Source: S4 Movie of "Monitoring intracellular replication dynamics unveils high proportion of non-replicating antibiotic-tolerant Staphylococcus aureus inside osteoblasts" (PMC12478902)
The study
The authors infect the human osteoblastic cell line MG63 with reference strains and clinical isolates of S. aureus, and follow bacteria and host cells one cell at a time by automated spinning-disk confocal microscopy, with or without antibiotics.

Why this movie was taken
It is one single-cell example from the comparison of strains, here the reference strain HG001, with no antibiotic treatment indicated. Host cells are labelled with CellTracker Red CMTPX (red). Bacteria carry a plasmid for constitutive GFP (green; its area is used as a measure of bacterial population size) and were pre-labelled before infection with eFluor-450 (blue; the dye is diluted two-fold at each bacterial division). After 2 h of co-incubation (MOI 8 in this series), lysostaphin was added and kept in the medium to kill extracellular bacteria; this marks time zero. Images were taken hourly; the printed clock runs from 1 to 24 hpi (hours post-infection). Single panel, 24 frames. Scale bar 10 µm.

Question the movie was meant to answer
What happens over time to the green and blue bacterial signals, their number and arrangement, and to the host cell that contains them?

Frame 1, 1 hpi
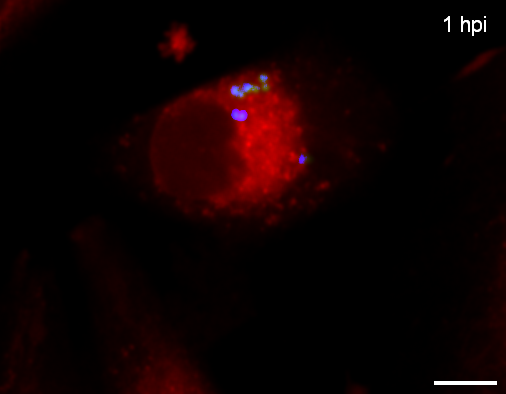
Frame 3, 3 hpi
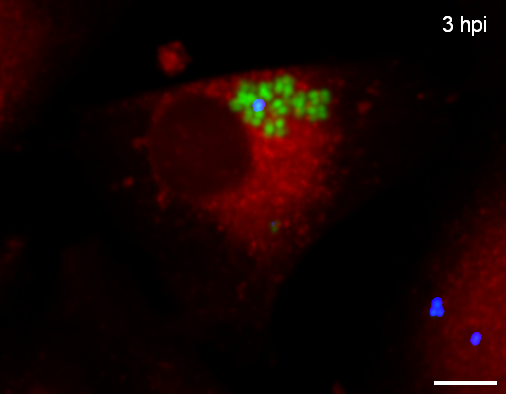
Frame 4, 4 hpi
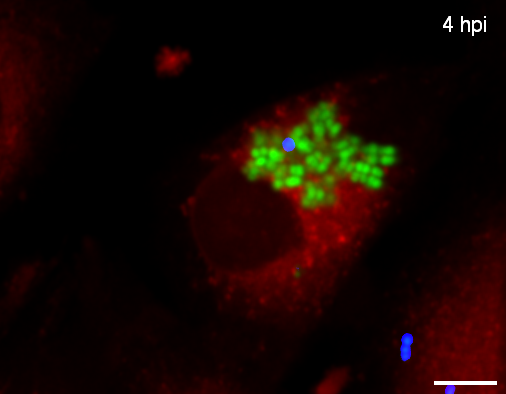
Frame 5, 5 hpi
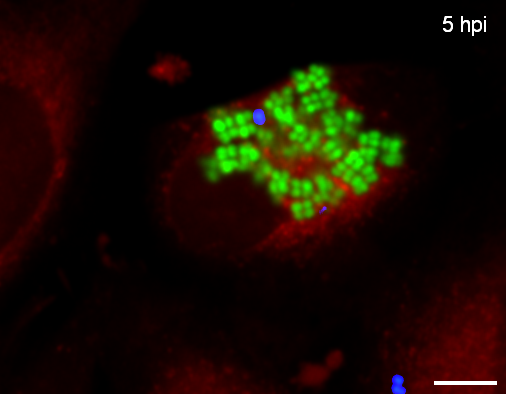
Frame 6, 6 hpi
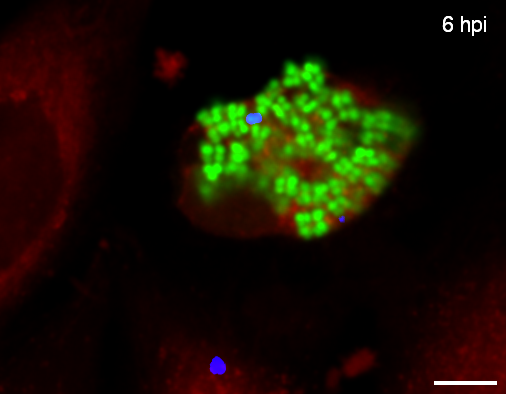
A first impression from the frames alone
Reporter brightness at 1 hpi sorts the cocci by later fate within one host. Seen: at 1 hpi the row has the strongest GFP and includes dye-poor cocci, the juxtanuclear pair has weaker GFP, and the small focus has almost none. The row then expands to about a hundred cocci, the pair stays undivided and dye-bright to 7 hpi, and the focus never multiplies. Bacteria only a few µm apart in one cell therefore diverge, so host identity alone cannot set the fate. Inference: the metabolic state at uptake, or the compartment of each coccus, decides. Weak GFP need not mean dormancy, because many GFP variants dim at acidic pH, so it could report a phagolysosome. Caveats: the row may already have started dividing at 1 hpi, and this is one host.

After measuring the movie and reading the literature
Brighter bacteria were probably already dividing
In one bone cell the bacteria that glow greener at the first time point had very probably begun dividing already, and in the only two other movies where it could be tested early green brightness did not reliably foretell which bacteria would multiply.

The tests that could settle this claim cannot be run here: no raw intensities before the first division, no z-stack, no compartment or pH marker, and one host at one time point.

The ordering itself is real. At 1 hpi, 5 of 5 row peaks (94-129) are brighter than both cocci of the juxtanuclear pair (74, 78) and the small focus (34). The row then becomes a sheet, while the pair remains one dye-bright object to 7 hpi.

The ordering probably does not come before the fates. At 1 hpi the row has already less dye than the pair (76/294 and 4/123 saturated pixels against 143/171), and by 2 hpi five peaks have become about 13. The pair matches many undivided cocci in other cells (81-92), though some bystanders are much dimmer. The small focus is blurred and its dye fades and apparently returns, so its GFP is unreliable.

Several measurements count against a simple growth reading. Within the row the cocci with most dye are the brightest (rho 0.9, n=5), and four dye-free row peaks at 2 hpi are no brighter than the pair. Focus does not explain the pair: its edges are as sharp as the row's.

Of five other movies, two can test prediction. In S3 the replicator is brighter at 1 hpi but already dye-poor, and a non-replicator outshines it at 2-3 hpi. In S5 the replicator (48) is dimmer than one same-host body (59, lost after 2 hpi) and brighter than a blurred non-dividing pair (7-12). So no movie supports the claim cleanly. In two late starters, S5 and S6, GFP stayed level or fell and then rose one to three hours before dye loss. That could be a short-lead sign of waking, but saturated blue may hide a first division.

What survives is that bacteria a few micrometres apart in one host diverge, so host identity alone does not fix fate. The source paper already counts this: 63.71% of hosts with fast replicators also held non-replicators, and Fig 2C-D is this cell. S5 Fig shows that a minority of HG001-infected cells is already replicating at 1 hpi. Compartment is a plausible cause, since uptake route affects escape in HeLa cells and low-replicating isolates are mostly vacuolar, but neither is tied to GFP brightness.

Verdict: a real difference in one frame, confounded with division probably already begun; prediction is not shown, and mixed fates are already in print.

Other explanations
1. Early GFP is a true predictor set at uptake: about 12%. For: this host at 1 hpi; S3 at 1 hpi (174 against 122 and 27); in S5 the replicator (48) beats a blurred pair (12 and 7) that never divides. Against: S3 replicator already dye-poor, order reversed at 2-3 hpi (255, 255 against 171, 123); one S5 same-host body is brighter (59, 107 against 48, 70), though it cannot be followed after 2 hpi, so its fate is known only as 'no second cluster appears'.

2. Focus or overlap of light: about 15%. For: the small focus is blurred; row cocci are crowded. Against for the pair: it is as sharp as the row, and the isolated upper row coccus still reads 107.

3. Acidic vacuole dims GFP in the pair: about 8%, untested. For: plausible for many GFPs; non-replicators are often vacuolar. Against: no marker, and undivided cocci in other cells are commonly as bright as the pair.

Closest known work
Nearest: PMC12478902 (source; opened): same cell, mixed fates in one host counted; no link of GFP brightness to fate. What is left as new is only the brightness link, which is not established here.

PMC13600698 (opened in passages): uptake route affects phagosomal escape and replication in HeLa cells; a mechanism for fate set at uptake, read with escape reporters, not GFP brightness.

PMC9684519 (opened in passages): low-replicating S. aureus isolates are mostly vacuolar; compares isolates, not neighbouring cocci.

PMC7198484 (opened in passages): fluorescence dilution shows intracellular non-dividing but metabolically active S. aureus that can restart; under antibiotic.

PMC9900177 (search opening only, not opened): GFP in S. aureus quenched by reactive oxygen in neutrophil phagolysosomes; another reason not to read dim GFP as dormancy.

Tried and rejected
Pair GFP after 3 hpi: swamped by neighbours. Dye as a generation count: blue is contrast-stretched and saturated. Brightness across movies: display scales differ (S1, S2 mostly at 255). Focus jitter from S1: green saturated. S6 at low threshold: noise, redone. Defocus as the cause of the row/pair gap: not supported by edge sharpness. 'More divisions, more GFP' within the row: contradicted. Literature searches on reporter brightness and fate: no direct match in titles or abstracts.

